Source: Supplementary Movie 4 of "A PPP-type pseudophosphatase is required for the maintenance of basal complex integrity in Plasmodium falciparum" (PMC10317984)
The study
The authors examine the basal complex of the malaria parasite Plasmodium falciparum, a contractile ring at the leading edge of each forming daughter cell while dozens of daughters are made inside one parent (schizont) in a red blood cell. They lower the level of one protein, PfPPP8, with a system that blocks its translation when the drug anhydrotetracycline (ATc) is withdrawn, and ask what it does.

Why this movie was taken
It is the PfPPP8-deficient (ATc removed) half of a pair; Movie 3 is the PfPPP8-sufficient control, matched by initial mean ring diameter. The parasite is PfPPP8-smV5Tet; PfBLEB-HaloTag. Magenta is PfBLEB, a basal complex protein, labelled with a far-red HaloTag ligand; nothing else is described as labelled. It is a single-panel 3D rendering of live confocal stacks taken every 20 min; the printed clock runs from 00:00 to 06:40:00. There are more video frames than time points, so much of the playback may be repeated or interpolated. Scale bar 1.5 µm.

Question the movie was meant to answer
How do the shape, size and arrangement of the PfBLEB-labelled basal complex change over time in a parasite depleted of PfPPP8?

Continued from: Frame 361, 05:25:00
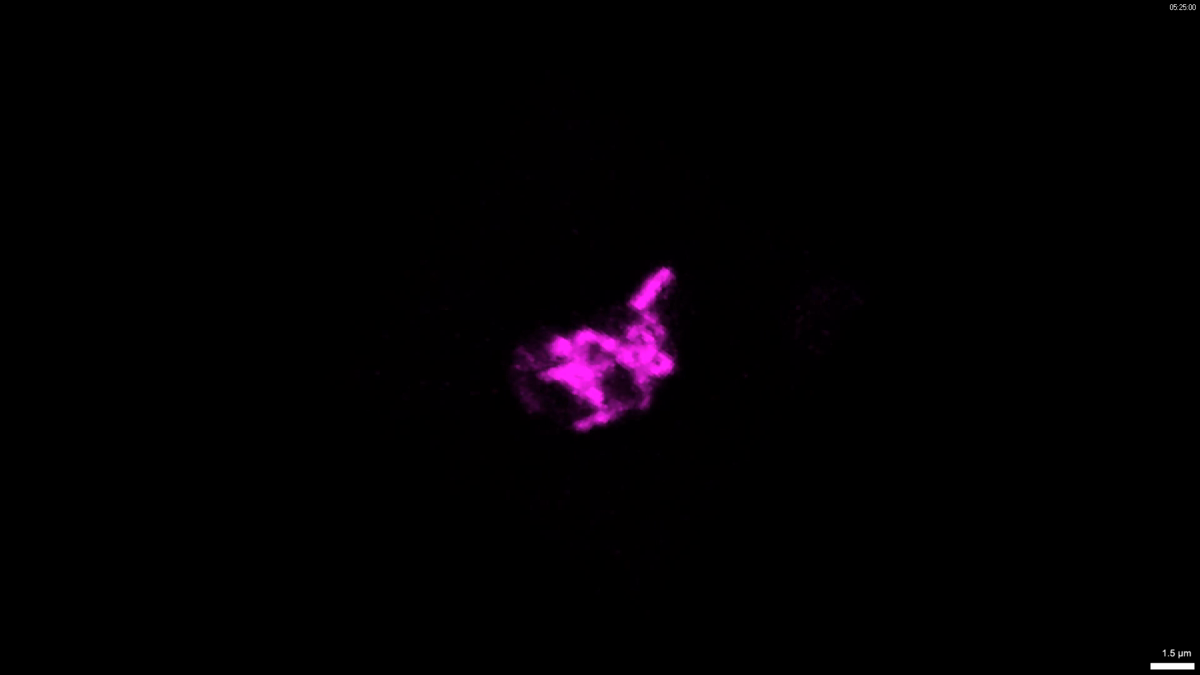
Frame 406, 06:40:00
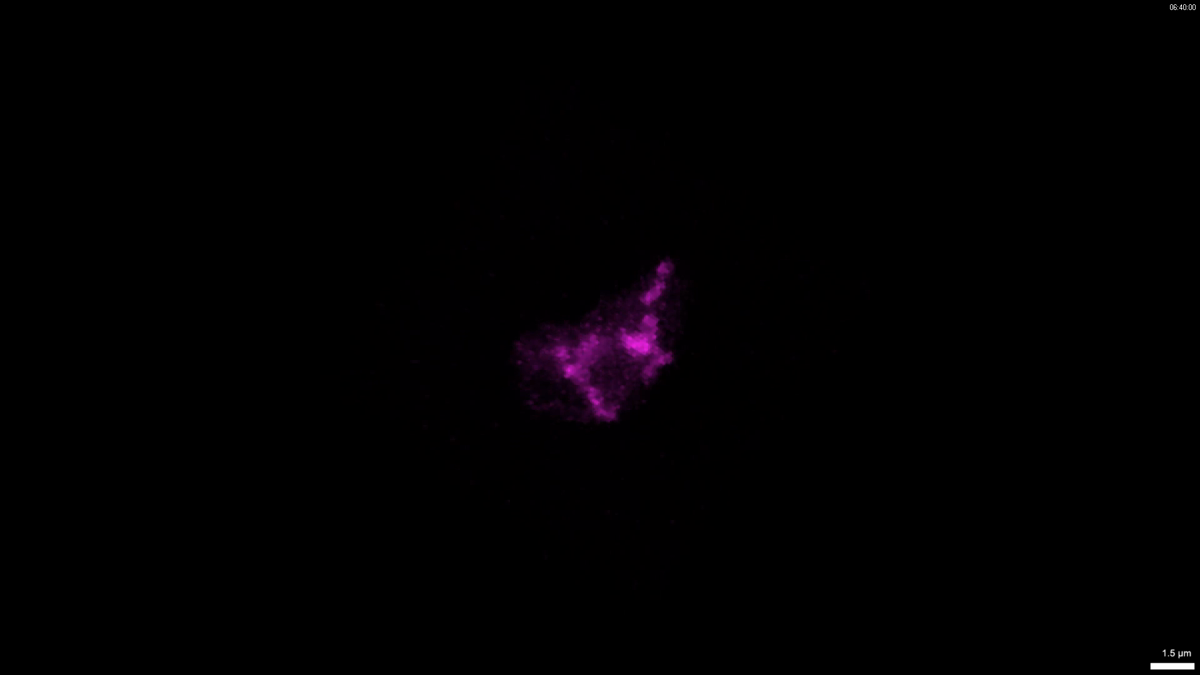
The basal complexes condense into a few thick walls and then lose PfBLEB, without ending as a set of separate contracted rings. At 5:50 the partitions and small rings around the centre have largely gone, leaving a dark space about 1.7 µm across. It lies between the band and the lobed side, where a narrower gap was seen at 5:00, so it is more likely a space between groups, or neighbours whose shared walls were lost, than one over-expanded complex. By 6:15 its lower side is open and the bar at the lobe tip has gaps. The lost small rings could have collapsed, contracted individually or broken up; the label does not separate these.

PfBLEB falls throughout: the summed signal is down about a tenth from 5:25 by 5:50, a quarter by 6:15 and 60% by 6:40, when only fragments remain in nearly the same places. The dark spaces do not brighten as the walls fade, so there is no sign that the label has moved into them. In other work the basal complex remains as a ring at the basal end of released merozoites (PMC11175456), so losing it here would not be the usual end. Protein loss or degradation fits, but the last step could also come from bleaching, focus loss or parasite death. No separated daughters or egress are visible with this label.

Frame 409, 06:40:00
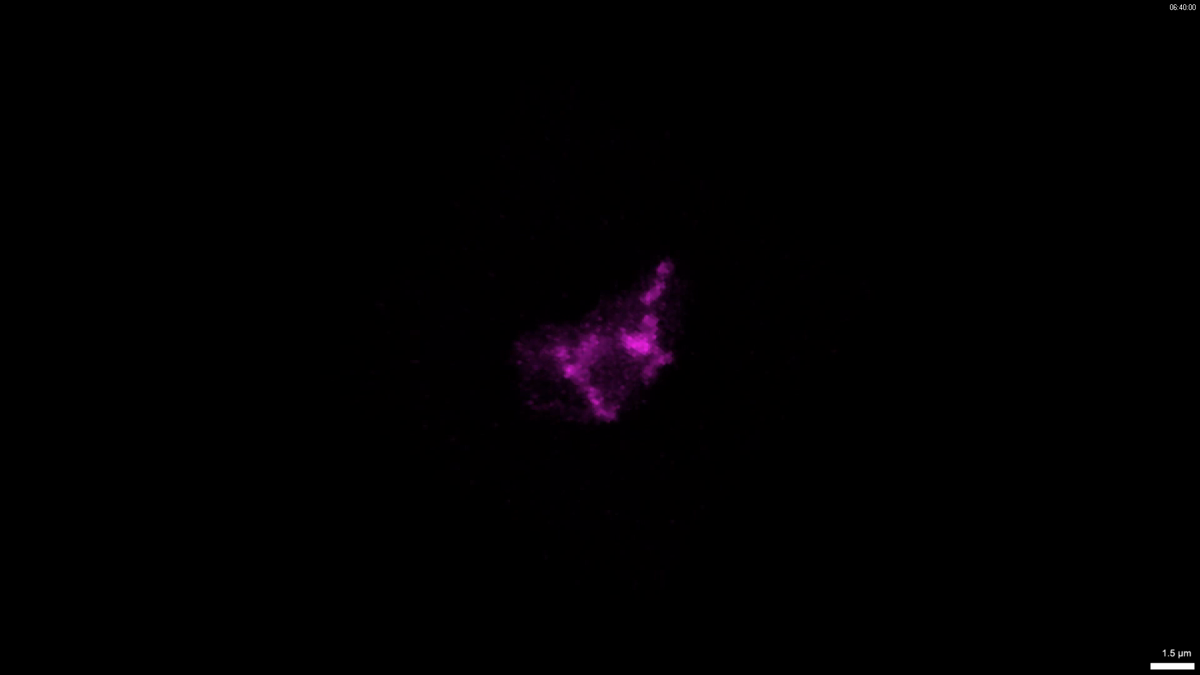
The basal complexes have not visibly changed: the clock still reads 6:40, and every PfBLEB fragment keeps its place and brightness, so this is the same stack held on screen. It does not show that loss of the label has stopped or reached a stable end state.

The movie therefore ends with PfBLEB in a bright clump, a broken bar at the lobe tip and a slanting strand, the remains of the band, around a faintly grainy space, with no closed set of small rings. Across the series, openings of unequal size persisted, became fewer and then disappeared, while PfBLEB condensed into thick walls from about 4:35 on before fading. The labelled area shrank, but not by every ring narrowing to its own point. That fits PfPPP8 being needed for even, separate and intact rings, although the cause rests on comparison with the PfPPP8-sufficient control.

The final dimming is steep at one time point but follows a decline that began by 5:50. Degradation, dispersal, bleaching, focus loss and parasite death all remain open.

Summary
In *P. falciparum* segmentation, each daughter merozoite extends from its apical end behind a basal complex ring, which normally widens, then narrows as the daughter is cut from the residual cytoplasm. PfBLEB reports that ring here, with PfPPP8 translation blocked.

At 00:00 the schizont already held many small, grainy rings, about 1 µm across, with brighter, crowded PfBLEB at its periphery. By 02:55 rings of about 0.7 to 1 µm lay side by side, some sharing borders, and the schizont had formed a lobe. At 03:20 wider outlines, up to about 1.6 µm, stood beside small ones, and by 03:45 fewer outlines remained, with a thick band between the halves. From 04:35 PfBLEB condensed: the labelled area fell from about 25 µm² at 04:10 to 20 at 05:00, 17 at 05:25 and 15 at 06:15, with little loss of total signal until 05:25. Small openings disappeared, leaving thick walls, a bar at the lobe tip and one wide opening, which broke open by 06:15. PfBLEB then dimmed to fragments by 06:40. Turning of single stacks accounts for several apparent shape changes, and from 05:25 the schizont is seen from its opposite face.

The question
The movie answers this partly. The PfBLEB-labelled complexes go from crowded, small rings (00:00) to open rings of unequal size with shared borders (03:20), then to fewer, wider outlines around a thick band (03:45), strands and clumps beside a large opening (05:00), and fragments (06:40). Unequal size, irregular shape and the lack of an orderly end state are fairly clear. In the PfPPP8-sufficient partner, Movie 3, the labelled area also roughly halves, but its rings stay similar in size and draw down into several separate bright foci. The difference is therefore not whether the label compacts, but that here it compacts into joined bars and walls.

Whether wide outlines are single over-expanded rings, fused neighbours or spaces between rings is not resolved, because rings cannot be tracked through turning and 25-minute clock steps. Individual contraction of some small rings after 05:00 cannot be excluded. Assigning these changes to PfPPP8 loss needs more parasites than one pair.

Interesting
First, PfBLEB forms a thick band between large openings at 03:45, and a similar one from 04:35 that can be matched, from the opposite face, to the slanting wall that lasts until the end. Neighbouring complexes may adhere or fuse there. Confidence is moderate that a contact zone exists and low for fusion. Expansion microscopy with membrane and PfBLEB labels could count the layers.

Second, the largest outline has a thick inner wall and a faint outer wall at 04:35 and 05:00, and the faint wall is seen again from the opposite face at 05:25. Uneven PfBLEB could make tension around a ring unequal, stretching or opening its thin side. Confidence is moderate that the wall is uneven and low for the mechanical effect. Isotropic imaging with a second basal complex protein, plus laser cuts on each side, would test it.

Third, PfBLEB declines from 05:50 and has lost about 60% of its 05:25 signal by 06:40, without brightening the dark spaces between its walls, whereas bright foci remain at the end of Movie 3. Damaged complexes may lose PfBLEB or be degraded before orderly contraction is complete. Confidence is low: focus loss, death and bleaching are not excluded. Shorter intervals with viability and cytoplasmic markers would help, as would proteasome inhibition to test whether degradation removes the label.

